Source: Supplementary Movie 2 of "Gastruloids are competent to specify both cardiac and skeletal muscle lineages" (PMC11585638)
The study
The authors grow gastruloids (aggregates of mouse embryonic stem cells that mimic early embryo development) for up to 11 days to study cardiopharyngeal mesoderm, the tissue that forms parts of the heart and the head muscles. Cells are aggregated at day 0, given the Wnt agonist CHIR99021 for 24 h from day 2, then bFGF, VEGF and ascorbic acid from day 4 to day 7, with shaking from day 4.

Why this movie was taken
It is a check on a stem cell line the authors derived from Mef2c-AHF-enhancer-Cre; Rosa-tdTomato blastocysts for lineage tracing. In this line, tdTomato labels descendants of some heart progenitors (outflow tract, right ventricle). The movie shows one live gastruloid at day 11 in a single grey panel that looks like transmitted light; no tdTomato colour is shown. No regions or axis are labelled. Scale bar 100 µm. The frame interval is not stated; many stored frames are repeats (about 256 distinct of 1505).

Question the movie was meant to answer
Does a gastruloid made from this line show any contractile movement at day 11, and if so, where and in what pattern?

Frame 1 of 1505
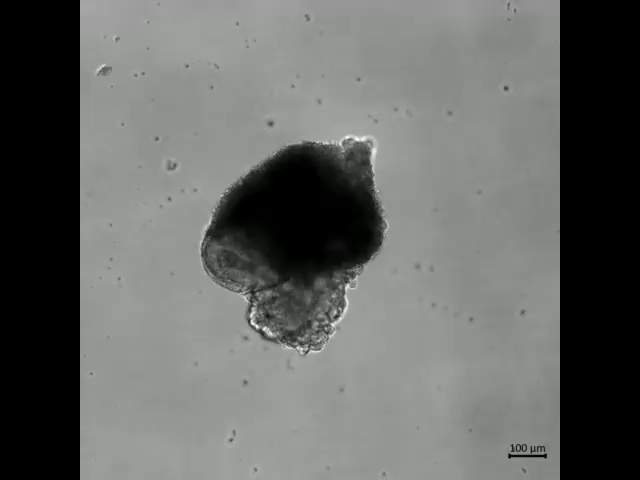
By day 11 this gastruloid has grown from an aggregate of stem cells into a structured tissue about half a millimetre across, and the question is whether any of it has become working muscle. The Wnt pulse pushes cells toward mesoderm, and bFGF, VEGF and ascorbic acid then favour cardiovascular fates. Cardiopharyngeal progenitors can form heart muscle or head skeletal muscle. In cardiomyocytes, spontaneous depolarisation lets calcium in, calcium makes the sarcomeres shorten, and gap junctions pass the signal on, so a coupled patch should beat rhythmically and together. Immature skeletal muscle would more likely twitch irregularly.

The tissue is clearly uneven. A thick, cell-dense body blocks nearly all the transmitted light, while thinner tissue projects from it: a smooth-edged lobe with curved internal contours, perhaps a wall around a cavity; next to it, a rougher lobe with rounded cells bulging from its edge, some possibly being shed; and a small translucent tip on the far side. Without labels, neither cell identity nor the anterior-posterior axis can be assigned.

A single frame cannot show contraction, so this is only the reference shape. Local, repeated shortening would point to muscle, whereas movement of the whole gastruloid together could be drift. Motion deep in the opaque body could go unseen.

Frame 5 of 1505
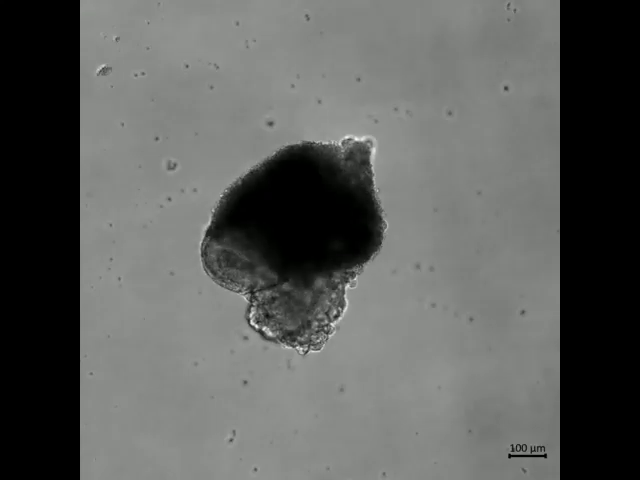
The gastruloid shows no clear contraction over this short interval. The thick body, the rough cellular lobe and the far translucent tip keep their outlines, and the rounded cells on the rough lobe stay attached, so there is no sign yet of shedding or of the whole tissue drifting. The inner contours of the smooth lobe and the crease where it meets the rough lobe look marginally different, but the difference is close to the flicker from video compression, and I would not call it a twitch.

This does not argue against muscle. Cardiomyocytes relax between beats as calcium is pumped back into the sarcoplasmic reticulum and out of the cell, so a few neighbouring frames could simply fall within that pause. The smooth lobe and its crease are worth watching: a contractile patch there should pull the same contours in the same direction and then release them, repeatedly.

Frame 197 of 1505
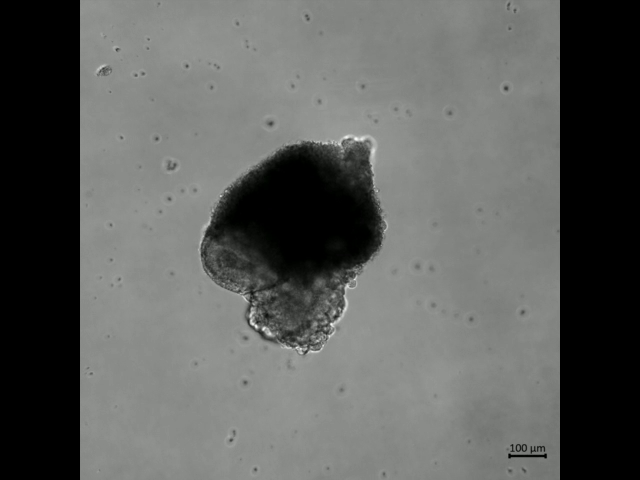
The tissue at the junction between the lobes contracts and relaxes three times in this interval and is at rest again at its close, so part of this gastruloid is already working like muscle. Pulls begin near frames 40, 106 and 166. In each, the rough lobe's edge jumps about 4 µm away from the thick body within one or two distinct images, the rounded cell at the lobe's base moves almost as far, and the inner end of the crease fades. Everything then settles back over the next few images, while a speck beside the gastruloid stays fixed, which argues against a shift of the whole field.

A fast, reversible movement of the same structures fits excitation followed by sarcomere shortening, then calcium removal and elastic recoil. Slow remodelling would not snap back. The three pulls are about ten to eleven distinct images apart, which suggests a spontaneous pacemaker rather than random twitches, although three beats are few.

The tip and the body's flank shift by only 1–2 µm, in the opposite direction, so the movement is local and not drift. The images do not show whether the shortening cells lie in the rough lobe or under the opaque body, nor whether they are cardiac or skeletal. The rounded cells stay attached, so shedding is not seen.

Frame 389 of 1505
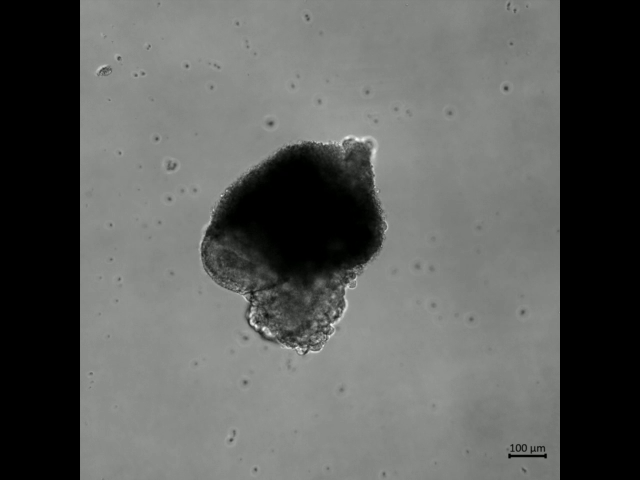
The rough lobe keeps beating. Three more pulls begin near frames 232, 298 and 364, again ten to eleven distinct images apart, and the tissue is relaxed at the close. Each time the lobe's edge moves about 4–5 µm away from the thick body, the crease's inner end fades, and both return within a few images. The tip stays straight and shifts only 1–2 µm, and the rounded cells remain attached.

Six pulls with nearly the same spacing and size make rhythmic, spontaneous firing the best explanation. Equal size suggests that the same group of cells is recruited each time, as expected if gap junctions couple them, although coupling is inferred and not imaged. The tissue is displaced for about two or three images per cycle and quiet for the rest, so a few widely spaced views can easily show it only at rest.

Specks suspended in the medium travel along smooth arcs during this time. They are carried by gentle flow, and their steady paths do not follow the beats. Rhythm favours cardiomyocytes, but cultured skeletal muscle can also contract spontaneously (PMC9745484), so the muscle type is not settled.

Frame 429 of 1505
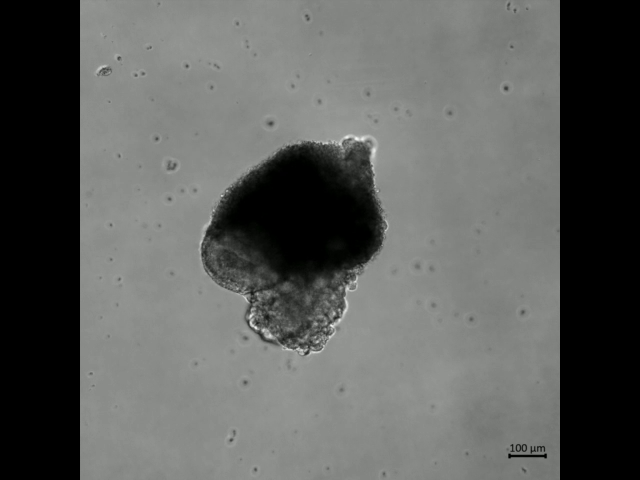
The rough lobe starts its next pull at the very end of this interval, after a normal rest. For most of the interval the crease stays a sharp, dark fold. Then its inner end abruptly fades, the rough lobe's inner texture rearranges, and the lobe's edge and free end begin to move away from the thick body, reaching about 4 µm at the edge. The body and the smooth lobe's outer rim barely move at this stage. A nearby speck keeps its place and focus, which argues against drift or refocusing.

This is the seventh pull at the same site, and it comes about as long after the previous one as the earlier beats did. A sudden tug after a predictable rest is what spontaneous depolarisation of a coupled muscle patch would produce, with calcium entry then shortening the sarcomeres. The contracting cells could lie within the lobe or under the opaque body, pulling the fold open from behind.

The crease is the most sensitive sign by eye, but the lobe's outer edge gives the clearest measure of how far the tissue moves. The regular timing supports a pacemaker; it does not by itself show that the cells are cardiac.

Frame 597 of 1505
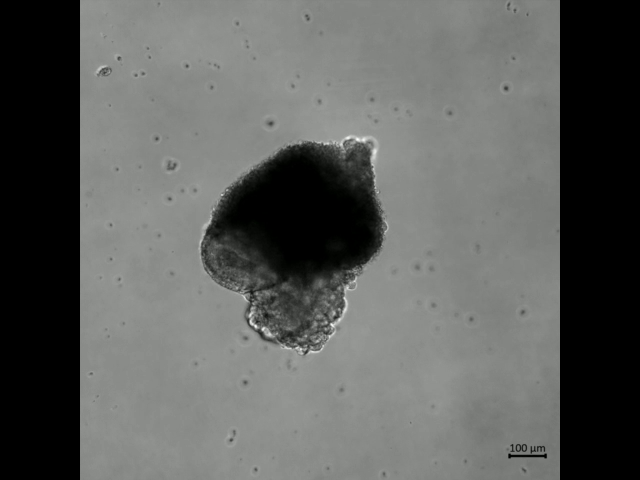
The tissue at the lobe junction finishes its seventh pull within a few images, then beats three more times, and is still relaxing from the last at the close. The new pulls begin near frames 484, 541 and 589. Each moves the rough lobe's edge about 4 µm away from the thick body and fades the crease's inner end, before the fold returns.

The spacing shortens from ten or eleven distinct images to about eight or nine, so the patch is firing somewhat faster. Because the size of the pull stays the same, the change lies in how often the cells are excited and not in how strongly they shorten. A faster pacemaker, warming on the microscope stage or another firing focus could explain this; the movie cannot separate them.

Release follows each pull. The rough lobe recoils first, and at the close it is nearly home while the rounded cell at its base and the smooth lobe's contours are still 1–3 µm from rest. The smooth lobe therefore moves slightly and late, most simply because it is dragged by its neighbour. Repeated recoil argues against growth or cell rearrangement. Whether the muscle is cardiac or skeletal remains open.

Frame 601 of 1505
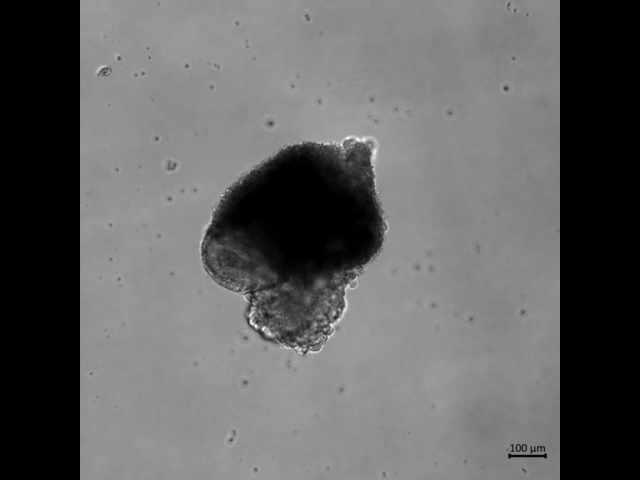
The lobe junction is completing the relaxation from the pull just before this interval, not starting a new one. The rounded cell at the junction moves about 2 µm back toward the body, which is the direction of release, since every pull has carried it away from the body. The rough lobe's inner texture and the smooth lobe's inner contours, displaced by about 1 µm, settle with it. The crease is a dark, continuous fold, the lobe's free end is already near rest, and the whole field brightens briefly without moving the tissue.

The order is informative: the lobe's edge recoiled first, and the cell at its base and the neighbouring lobe follow. That fits falling calcium ending the active force, while softer or more distant tissue creeps back under stored elastic strain. No fresh shortening is needed to explain these small shifts. Muscle type cannot be read from a relaxation this brief.

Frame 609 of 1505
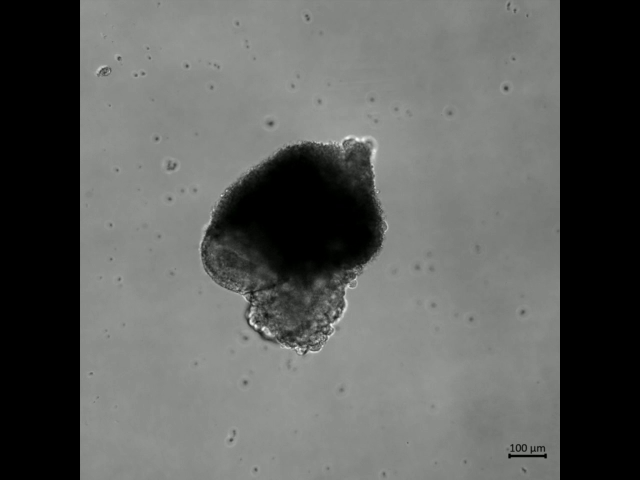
The gastruloid is at rest between beats. The crease is a dark fold and the rough lobe's edge does not move. The rounded cell on the flank shifts about 1 µm inward, but the translucent tip shifts the same way by about as much and the smooth lobe by rather less, so this looks like a slight rocking of much of the gastruloid, with no local inward pull. A nearby speck fixed in place does not follow, so it is probably not a shift of the whole field.

The movement therefore gives no evidence for a second contractile site under the flank. In a real pull the lobe's edge moves about 4 µm and the tip goes the opposite way from the lobe. Here neither happens. The quiet state is what would be expected once calcium has been cleared and the muscle cells are waiting for the next spontaneous depolarisation.

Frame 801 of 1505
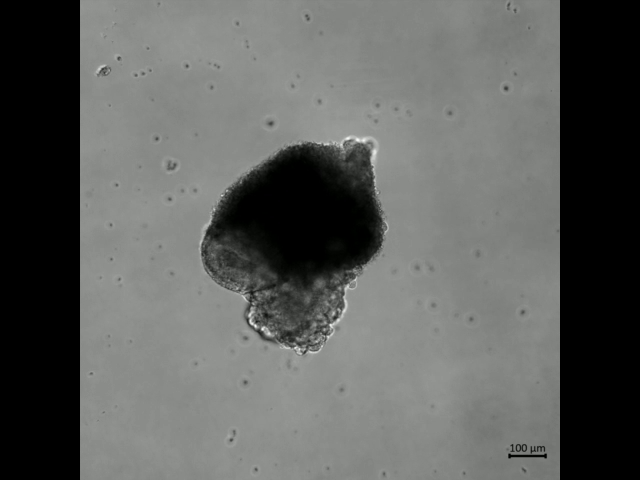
The lobe junction beats four times here, with pulls beginning near frames 625, 673, 721 and 763, and it is relaxed at the close. In the first three the rough lobe's edge moves about 4 µm away from the thick body, as before; in the fourth it moves about 3 µm. Each time the crease's inner end fades and then returns as a dark fold, and the rounded cell at the lobe's base follows. The tip and the flank shift 1–2 µm the opposite way, so the rough lobe and the tip move slightly apart.

The spacing is now about seven or eight distinct images, shorter than at the start, while the pull is mostly unchanged. A coupled patch driven by a faster pacemaker fits this. The weaker fourth pull could mean that fewer cells joined in, or that the peak fell between images, so I would not read much into a single small beat.

Small specks in the medium drift along their own paths, out of step with the tissue. The flank makes no movement of its own beyond this small counter-movement, so there is no sign of a separate contractile site there. Steady rhythm makes cardiac muscle more plausible, but identity is not shown.

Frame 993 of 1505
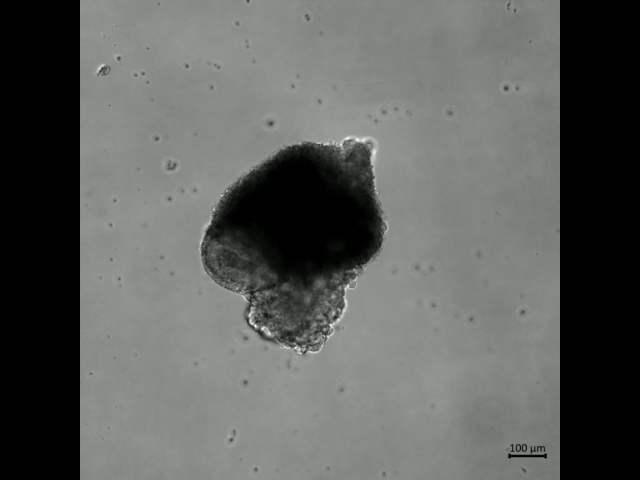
The lobe junction beats three more times and then pauses. Pulls begin near frames 811, 859 and 901. The first two move the rough lobe's edge about 4–4.5 µm away from the thick body, while the third moves it only about 2.5 µm. After that the crease stays a dark, continuous fold to the close of the interval, well past the time when another beat was due, and the lobe's edge stays still.

This is the first clear break in the rhythm. The pacemaking cells may have failed to reach threshold, or they may have fired without exciting the rest of the patch, which is a known weakness of poorly coupled immature tissue. The small beat before the pause may belong to the same disturbance, with fewer cells recruited, but its peak could also have fallen between images.

The fold returns to the same resting shape, so the tissue is not damaged or remodelled by the repeated pulls. Small specks in the medium keep moving through the pause, so real time passes and the stillness is not a repeated image. Interval variability is also found in cultured clusters of cardiomyocytes (PMC8178324), so a missed beat does not rule out cardiac muscle.

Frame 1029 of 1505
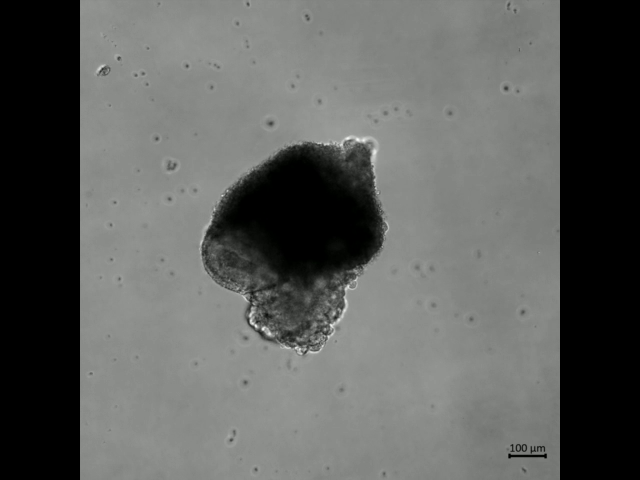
The lobe junction resumes beating at the start of this interval, with one full-sized pull beginning near frame 997, and then rests. The rough lobe's edge moves about 4 µm away from the thick body, the rounded cell at its base moves about 3 µm, and the crease's inner end fades. The edge is back within two images, and the rounded cell and the smooth lobe's contours follow a little later.

The pull ends a pause about twice as long as the recent spacing. One skipped beat in an otherwise continuing rhythm would give that gap: the pacemaker may have kept time while the patch failed to respond once. A true slowing of the pacemaker is also possible, and a single gap cannot decide. The full size of this beat shows that the contractile machinery recovered completely.

Near the close much of the gastruloid shifts sideways by about 1 µm without the lobe's edge moving away from the body. That is not the pattern of a pull and is more likely passive rocking. The cells' identity remains open.

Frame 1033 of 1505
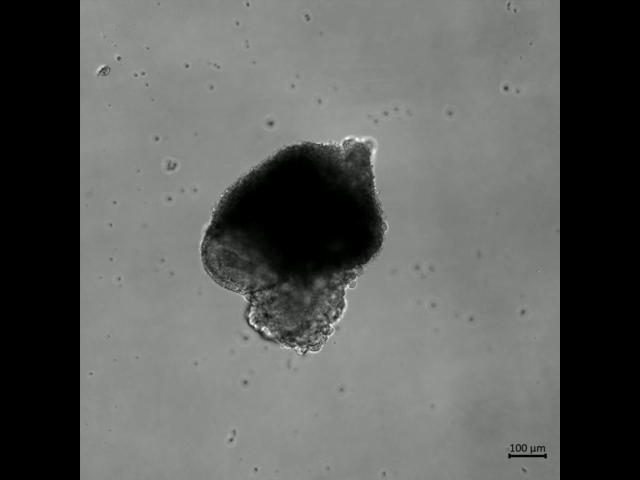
The gastruloid is between beats and makes only a small sideways movement. The smooth lobe's rim, the rounded cell on the opposite flank and the translucent tip all shift by about 1 µm in the same direction, so one side appears to move outward while the other moves inward. The rough lobe's edge makes no movement away from the body and the crease stays a dark fold.

If one flank moves in as the other moves out, the tissue is being displaced or tilted, not squeezed. This shift undoes the similar one seen at the end of the last interval, so the two together look like a brief passive rock that has returned. A beat would instead drive the rough lobe about 4 µm away from the thick body, with the tip going the other way. I therefore see no evidence here for a second group of muscle cells in the middle of the opaque body, although weak shortening deep inside could still be hidden.

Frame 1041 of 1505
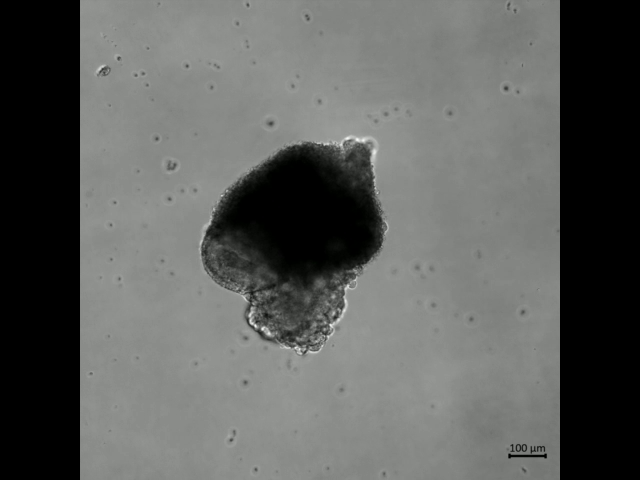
The gastruloid is at rest over this short interval. The rough lobe's edge, the crease and the rounded cells keep their resting positions, and the other outlines change by less than about 1 µm, while a few small specks in the medium move, so time is passing.

The slight sideways rock has not developed into a pull, which supports a passive cause. The last beat ended several images ago, so this stillness fits the quiet phase of the cycle, when calcium has been cleared and the muscle cells are drifting back toward the threshold for the next spontaneous depolarisation. At the recent spacing another beat should be due soon.

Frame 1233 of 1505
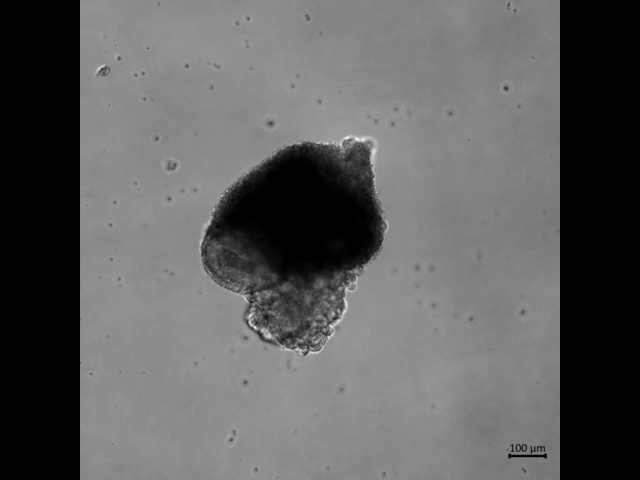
The lobe junction contracts repeatedly here, but its rhythm becomes irregular, and the tissue is held in a pull at the close. A normal beat begins near frame 1045. From about 1063 to 1099 the rough lobe stays displaced for about six images, easing only partly near 1075, before it relaxes fully. A short pull follows almost at once near 1105, another comes near 1171, and then one starting near 1213 builds over about three images and is still held at about 4 µm. The crease's inner end fades each time, and the rounded cell at the lobe's base moves away from the thick body with the lobe's edge.

The same structures move by the same amount, so one contractile site is still acting. What changes is the timing. Staying shortened for two to three times the usual duration could mean that new excitations arrive before the cells have relaxed, or that calcium is cleared too slowly. Several foci pulling slightly out of step could look similar, and the slow build-up of the last pull would suit that.

Heart muscle normally resists fused beats because it is refractory while shortened, and skeletal muscle fuses twitches readily, so this stretch leaves muscle type open. Immature or stressed cardiomyocytes can also fire irregularly.

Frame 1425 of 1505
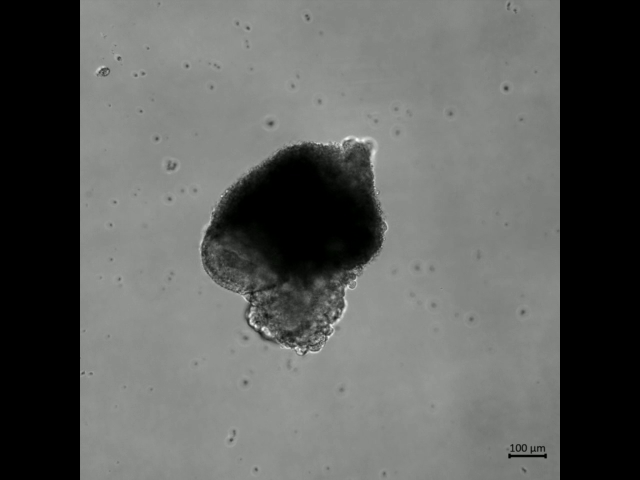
The prolonged pull at the lobe junction is released, and the tissue returns to shorter, separate beats. The rough lobe stays displaced only a little longer, then most of the recoil occurs between two successive images near frame 1243, with the crease restored as a dark fold soon after. Three normal pulls follow, beginning near frames 1297, 1345 and 1393, each moving the lobe's edge about 4–5 µm away from the thick body. The tissue is relaxed again at the close.

These beats are about eight distinct images apart, close to the spacing before the disturbance, so the pacemaker has recovered its pace. The long pull therefore did not exhaust or injure the contractile cells, and its size was no larger than a normal beat, which suggests that duration and not force was altered. A passing burst of extra excitation, or slow calcium removal for a while, would fit; neither was imaged.

Recoil is abrupt even after the held pull, as expected if force ends together across a coupled patch and the stretched tissue springs back. The tip and the flank again make only a small counter-movement. Cardiac and skeletal muscle are still not separated, though a return to regular beating is more typical of heart muscle.

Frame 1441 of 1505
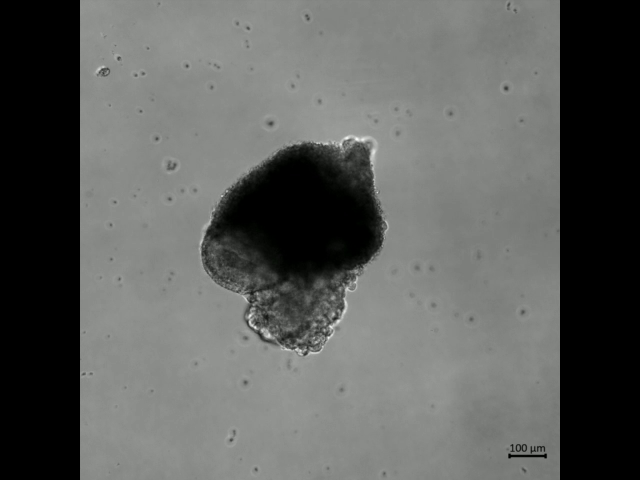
The lobe junction begins another pull on schedule. The tissue rests for most of the interval, then shifts abruptly at the last moment: the inner end of the crease fades, the rough lobe's inner texture rearranges, its edge moves about 4 µm away from the thick body, its free end about 3 µm and the rounded cell at its base about 2 µm. The translucent tip moves about 2 µm the opposite way, while the smooth lobe has hardly moved yet and a nearby speck holds its place, so drift is unlikely.

The pull comes about eight distinct images after the last, matching the recent beats, so the regular rhythm has resumed. Its onset takes no more than one image, which fits excitation-triggered shortening.

The lobe's parts move by different amounts, so it is deformed and not simply carried as a rigid piece. Muscle could therefore lie within the lobe as well as in or beside the opaque body. Opposite movements at the two ends mean that the visible outline lengthens slightly during the pull; tissue may be squeezed out of the opaque body or tilted, and one view cannot tell which.

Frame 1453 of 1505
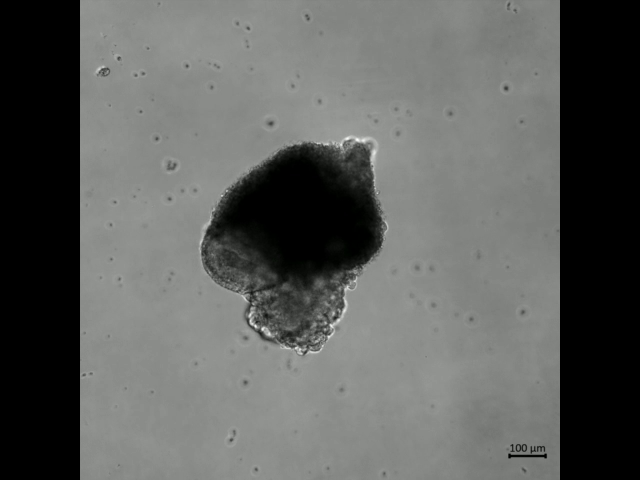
The tissue at the lobe junction relaxes from this pull. The rough lobe's edge has started back at the first image after the peak and is within about half a micrometre of rest by the close, when the crease again forms a continuous dark fold reaching the thick body. The rounded cell at the lobe's base lags: it is still near its furthest point when the edge begins to return, then recovers by about 2–3 µm. The smooth lobe's contours shift by about 1 µm after the rough lobe has peaked and also return late.

This order suggests that the force acts first on the rough lobe or the tissue it joins, and that the rounded cell and the smooth lobe are dragged along elastically. A wave of excitation passing from one part to another could give a similar delay, but the smooth lobe's movement is small and shows no shortening of its own. Most of the recoil takes only one or two images, as expected when falling calcium ends the cross-bridge pull.

This beat matches the many before it in size and course, which supports spontaneous beating by a fixed patch. The true rate is unknown without the frame interval, and cardiac identity is not shown.

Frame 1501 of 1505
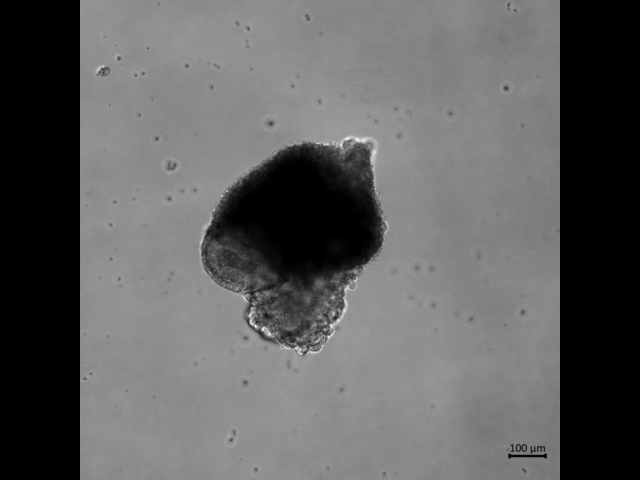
The lobe junction beats once more and is nearly relaxed as the movie ends. The tissue rests after the previous beat, then a pull begins near frame 1489: the rough lobe's edge moves about 4 µm away from the thick body, the crease's inner end fades and the rounded cell at the lobe's base moves about 3 µm. By the close the crease is again a dark, continuous fold and the edge is within about half a micrometre of rest.

The beat follows the last by about eight distinct images, as the recent ones did. The muscle is displaced for roughly a quarter of the movie and at rest for most of the remainder, as expected if calcium is cleared quickly and the cells then wait for the next spontaneous depolarisation.

The movie therefore shows repeated, local beating, largely rhythmic, with a skipped beat and a stretch of prolonged pulls, while the rest of the gastruloid makes only small secondary movements. Its rate in real time is unknown. Rhythmic spontaneous beating suits cardiomyocytes, but without tdTomato or muscle markers neither their identity nor their descent from Mef2c-AHF progenitors can be shown.

